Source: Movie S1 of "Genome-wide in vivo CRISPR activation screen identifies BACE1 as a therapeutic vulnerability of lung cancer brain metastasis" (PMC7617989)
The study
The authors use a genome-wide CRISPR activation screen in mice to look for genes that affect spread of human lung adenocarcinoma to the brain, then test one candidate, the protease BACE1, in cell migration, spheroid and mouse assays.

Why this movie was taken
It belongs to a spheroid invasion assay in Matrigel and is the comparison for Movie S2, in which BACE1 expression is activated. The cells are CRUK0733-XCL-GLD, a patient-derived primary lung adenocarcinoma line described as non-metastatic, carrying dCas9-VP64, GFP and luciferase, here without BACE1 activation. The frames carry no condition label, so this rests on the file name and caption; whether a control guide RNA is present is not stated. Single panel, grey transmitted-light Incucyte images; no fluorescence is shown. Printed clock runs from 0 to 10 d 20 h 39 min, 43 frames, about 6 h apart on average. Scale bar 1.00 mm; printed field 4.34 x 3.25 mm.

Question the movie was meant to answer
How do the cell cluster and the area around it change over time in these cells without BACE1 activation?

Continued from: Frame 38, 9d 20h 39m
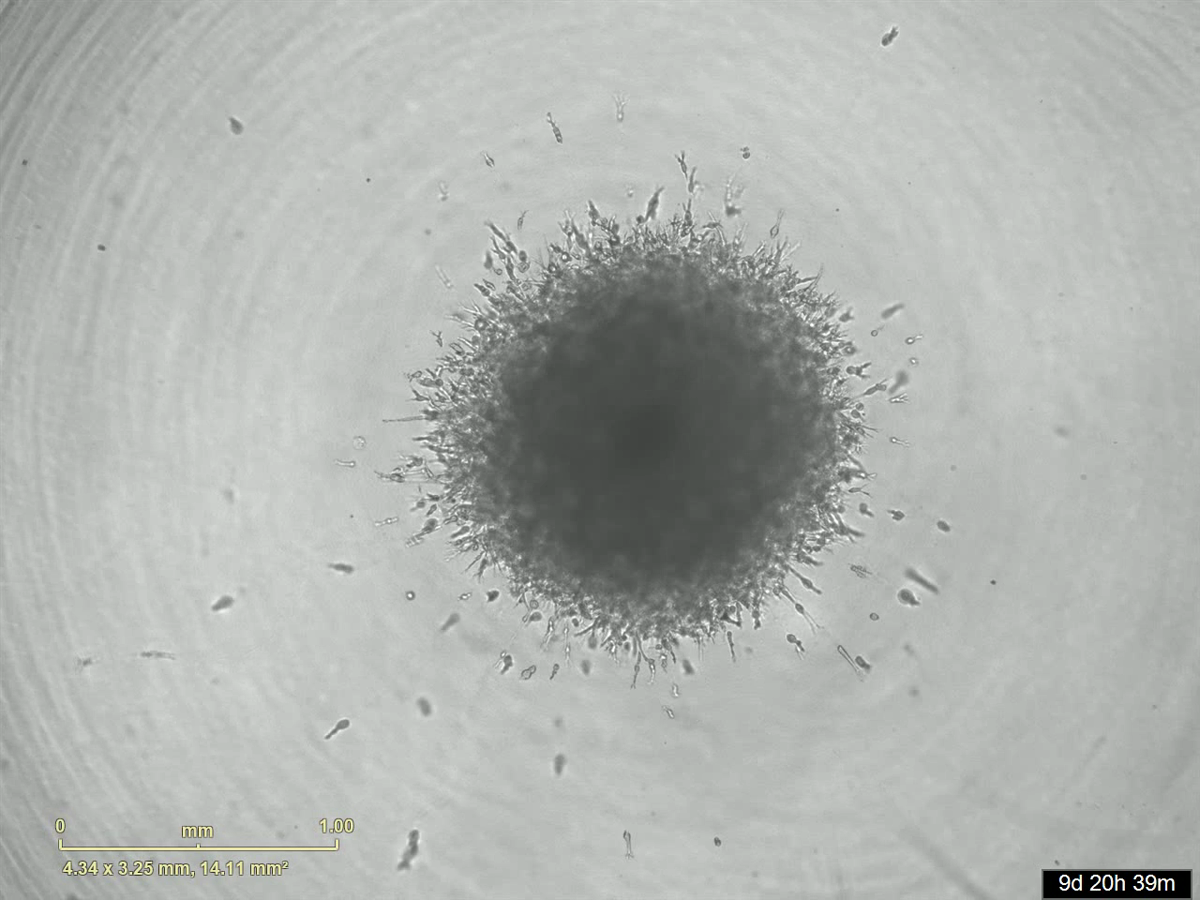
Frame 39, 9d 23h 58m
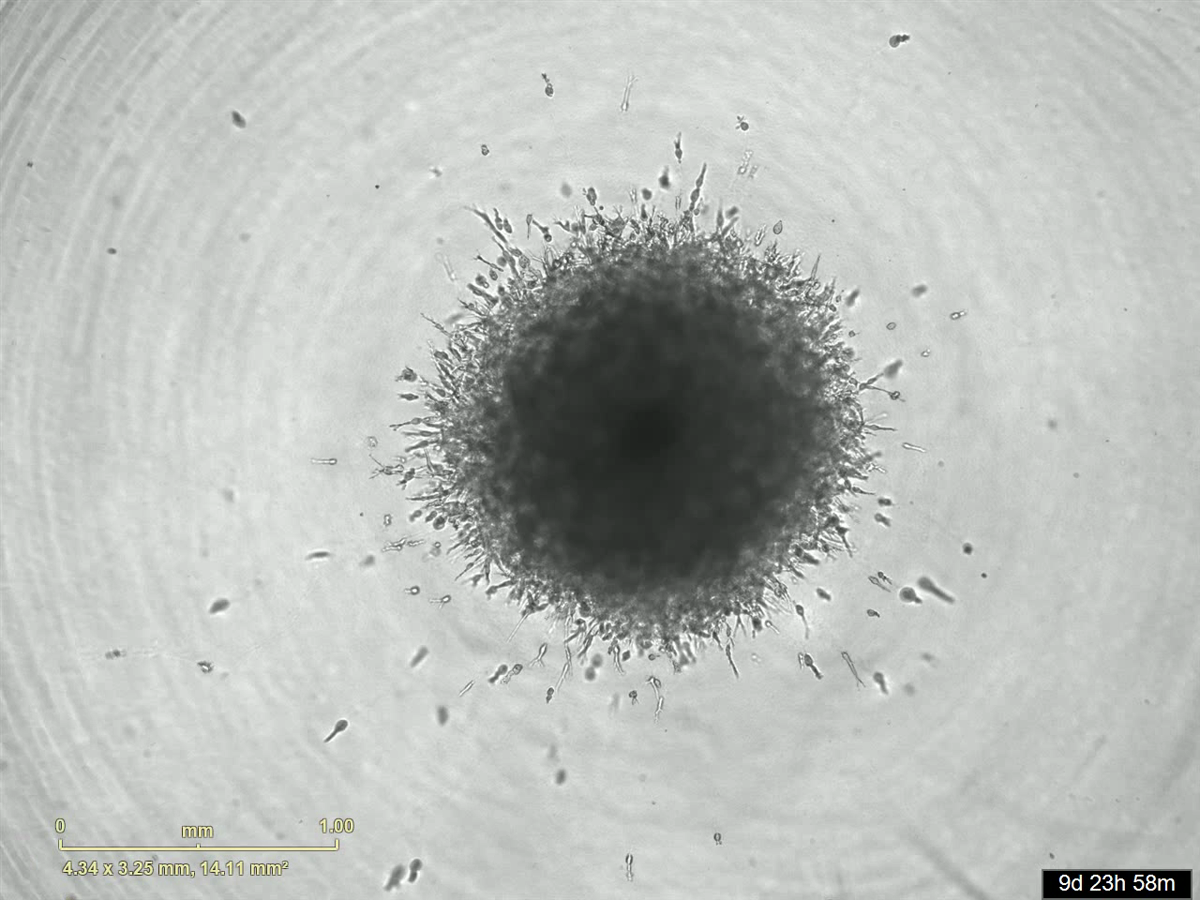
The spheroid's rim cells keep feeding invasion, and this short 3.3 h interval makes individual movements easier to trust. The body itself widens by only a few percent at most, while spindle-shaped cells at its edge lengthen, change position and remain aligned outward. Several separate cells on different sides appear to move about 0.06 to 0.16 mm away from the rim, or roughly 20 to 50 µm per hour. Others, including one with a long trailing process, hardly move, so escaped cells probably alternate between migrating and pausing or differ in motility.

Debris specks on several bearings all shift inward by about 0.04 mm. This near-simultaneous convergence fits continued actomyosin traction on the gel and argues against stage drift or one-directional flow. Nearly stationary cells may be resisting that pull or migrating outward just fast enough to offset it.

The core's deeper darkness appears too abruptly to be read as growth or necrosis; an exposure or focus change could explain it.

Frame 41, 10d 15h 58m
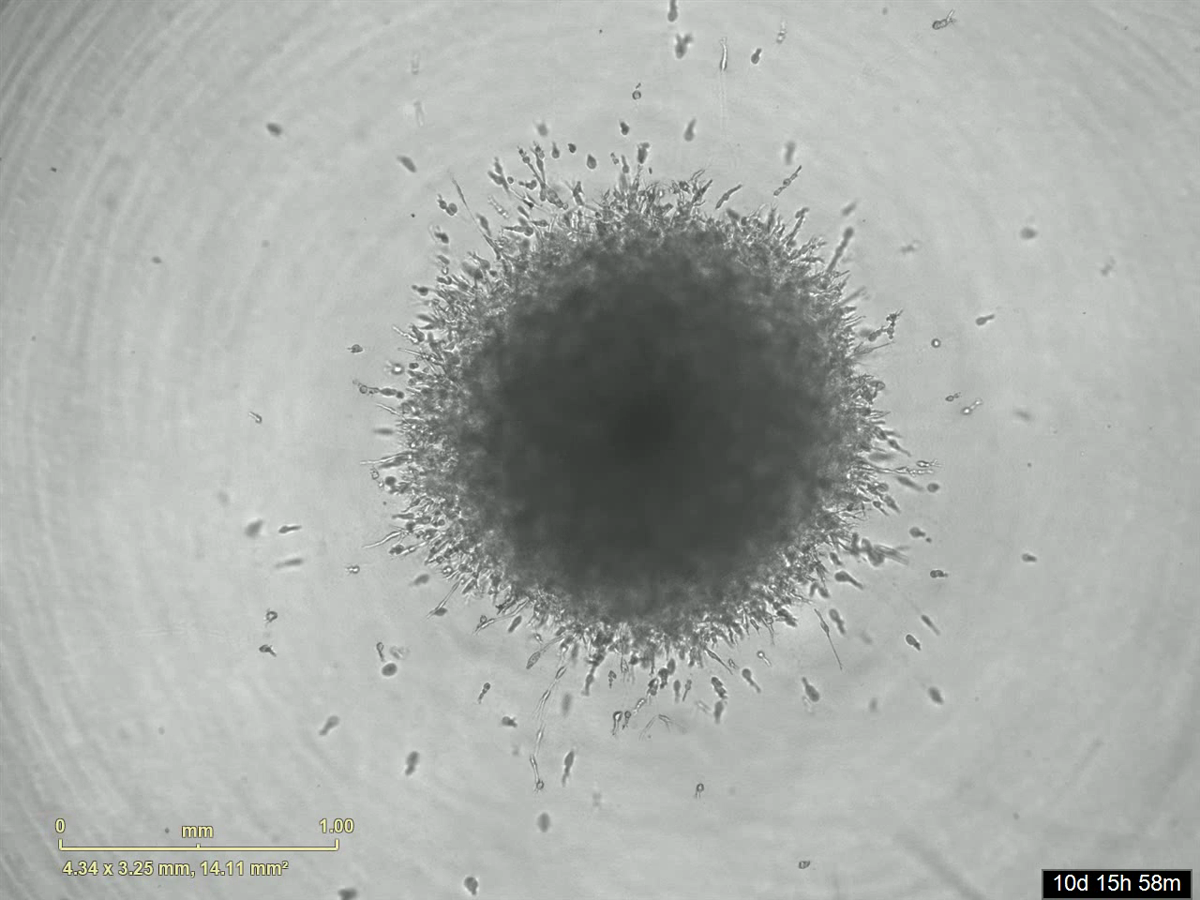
The spheroid keeps expanding while its rim sheds more single cells, with no sign of either process slowing. The body widens by about 8 to 10% in 16 h, roughly 20% in footprint, and the cells just beyond its fringe become more numerous, especially on the sides that already had most escapees. Continued proliferation with detachment of leader cells still fits best. A few elongated cells now lie nearly in file, so followers may be using paths opened by a leader's proteolysis or pulling.

Escaped cells still differ in direction. On one side, several probably move about 0.3 to 0.4 mm outward. Elsewhere, two far cells probably return by about 0.25 and 0.5 mm, beyond the roughly 0.15 mm inward drift of debris at that distance. They run along a faint pair of parallel lines that stays in the gel after they pass, probably a channel or trail left by migration, so a returning cell may be reusing a ready-made path. Debris drifts about 0.2 mm inward near the rim and only about 0.08 mm at the farthest speck, as expected if the spheroid's traction weakens with distance through the gel.

The core's abrupt darkening has partly reversed, favouring an imaging cause.

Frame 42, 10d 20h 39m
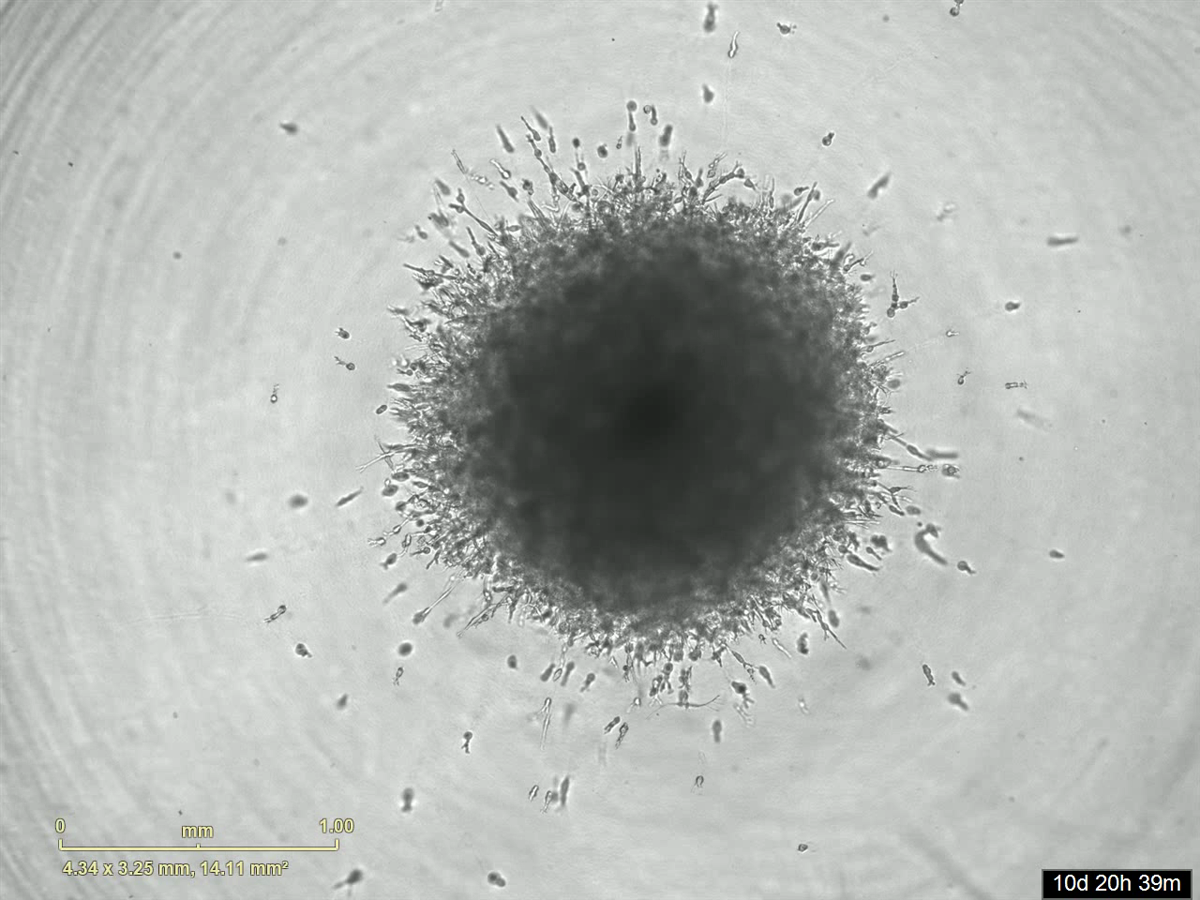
The spheroid keeps invading to the end of the record, with this 4.7 h interval showing rearrangement at the rim more than growth. The main mass widens by a few percent at most, but several rim cells lengthen or branch outward, with rounded cell bodies strung along their processes. One curved, out-of-focus body now stands just off the rim where a mass had been joined to it, so small groups may leave as well as single cells; similar bodies lay there a day earlier, so a true break-away is uncertain.

On one side, several escaped cells shift about 0.1 mm outward, roughly 20 µm per hour, while nearby debris moves slightly inward; elsewhere cells move inward, some barely faster than the debris. Active migration against traction and passive carriage therefore probably coexist. The earlier file of cells is less orderly, but paths themselves last: one paired-line track in the gel has now persisted for about 20 h and drifts inward with the debris, and another lies straight behind an outward-moving cell. Cell-made paths could therefore guide later cells, whether cut by proteases or merely pushed open. The core's darkening has recurred, so it remains uninterpretable.

Over the whole movie, cells without BACE1 activation compact, grow and invade; any BACE1 effect would have to be judged against this substantial baseline.

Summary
Adhesion and probable actomyosin tension first gather these lung adenocarcinoma cells. A loose aggregate 0.8 to 0.9 mm across (0 h) condenses by 16 h and rounds into a spheroid of 0.35 to 0.4 mm by 2 d 16 h. Streaky texture and displaced debris at about 2 d 21 h probably mark Matrigel addition. Rim cells extend spikes by 3 d 0 h and form a nearly complete fringe by 3 d 16 h, presumably through integrin grip and actin-driven protrusion, perhaps with proteolysis.

The spheroid then grows and invades together. Its dense body widens from about 0.5 mm (4 d) to 0.9 mm (7 d) and about 1.6 mm at the end, ringed by a loosened outer zone of radially aligned cells. Proliferation probably drives much of this, with outward movement adding to it. The rim advances only a few µm per hour, whereas single cells can cover 20 to 50. A few elongated cells detach from about 3 d 8 h; they become numerous later, some lying more than 1 mm from the rim, and some leave lasting tracks in the gel. Debris drifts inward, suggesting that the spheroid pulls on its gel.

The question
Without BACE1 activation, the cluster compacts, rounds, then expands steadily without an evident plateau. Its surroundings hold only a handful of escaped cells at 4 d, gain many separate, elongated cells around a protrusive fringe by 7 d, and more by 10 d 20 h 39 min. The movie answers the descriptive question clearly for this spheroid: 0 h to 2 d 16 h show compaction, 3 d 0 h to 4 d the onset of invasion, and later frames sustained growth and escape. It answers mechanism only partly, because proliferation, death and force are unlabelled. One spheroid cannot show variability or any BACE1 effect, and the condition itself rests on the caption. In Movie S2, one BACE1-activated spheroid enlarges by a similar factor but is surrounded by visibly more escaped cells from mid-movie; it also starts larger, so one pair can only suggest a difference.

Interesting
1. Debris on several bearings converges on the spheroid: late on, about 0.2 mm in 16 h near the rim but under 0.1 mm at 2.4 mm from the centre. This could mean long-range traction that strains matrix and guides cells; contractile tumour spheroids pull collagen inward in this way, with displacement falling with distance [PMC7192581]. Fairly sure of the convergence, moderately of its cause; settling or flow could contribute. Embed beads, inhibit myosin II with blebbistatin and include cell-free gels.

2. Escaped cells differ: some move outward against the drift, some pause, and one travels about 0.8 mm back within 24 h. Near the end, two return along a paired-line track that lasts about 20 h. This could reflect random turning, reuse of cell-made paths, aligned matrix or a soluble cue. Fairly sure that reversal occurs, unsure why. Image every 10 to 20 minutes using the GFP, label the matrix to see whether tracks are cut or pushed open, and add a protease inhibitor: ovarian cancer spheroids enter Matrigel without matrix metalloproteinase activity [PMC2519089].

3. Spikes appear within hours of the apparent gel addition, after days of cohesion, and at the same clock times in Movie S2. Matrix contact may trigger an invasive programme already available to these "non-metastatic" cells. Fairly sure of the sequence, less of causation, since handling or added medium coincides. Compare Matrigel with inert gel and medium-only addition, block β1 integrin, and stain E-cadherin and vimentin.

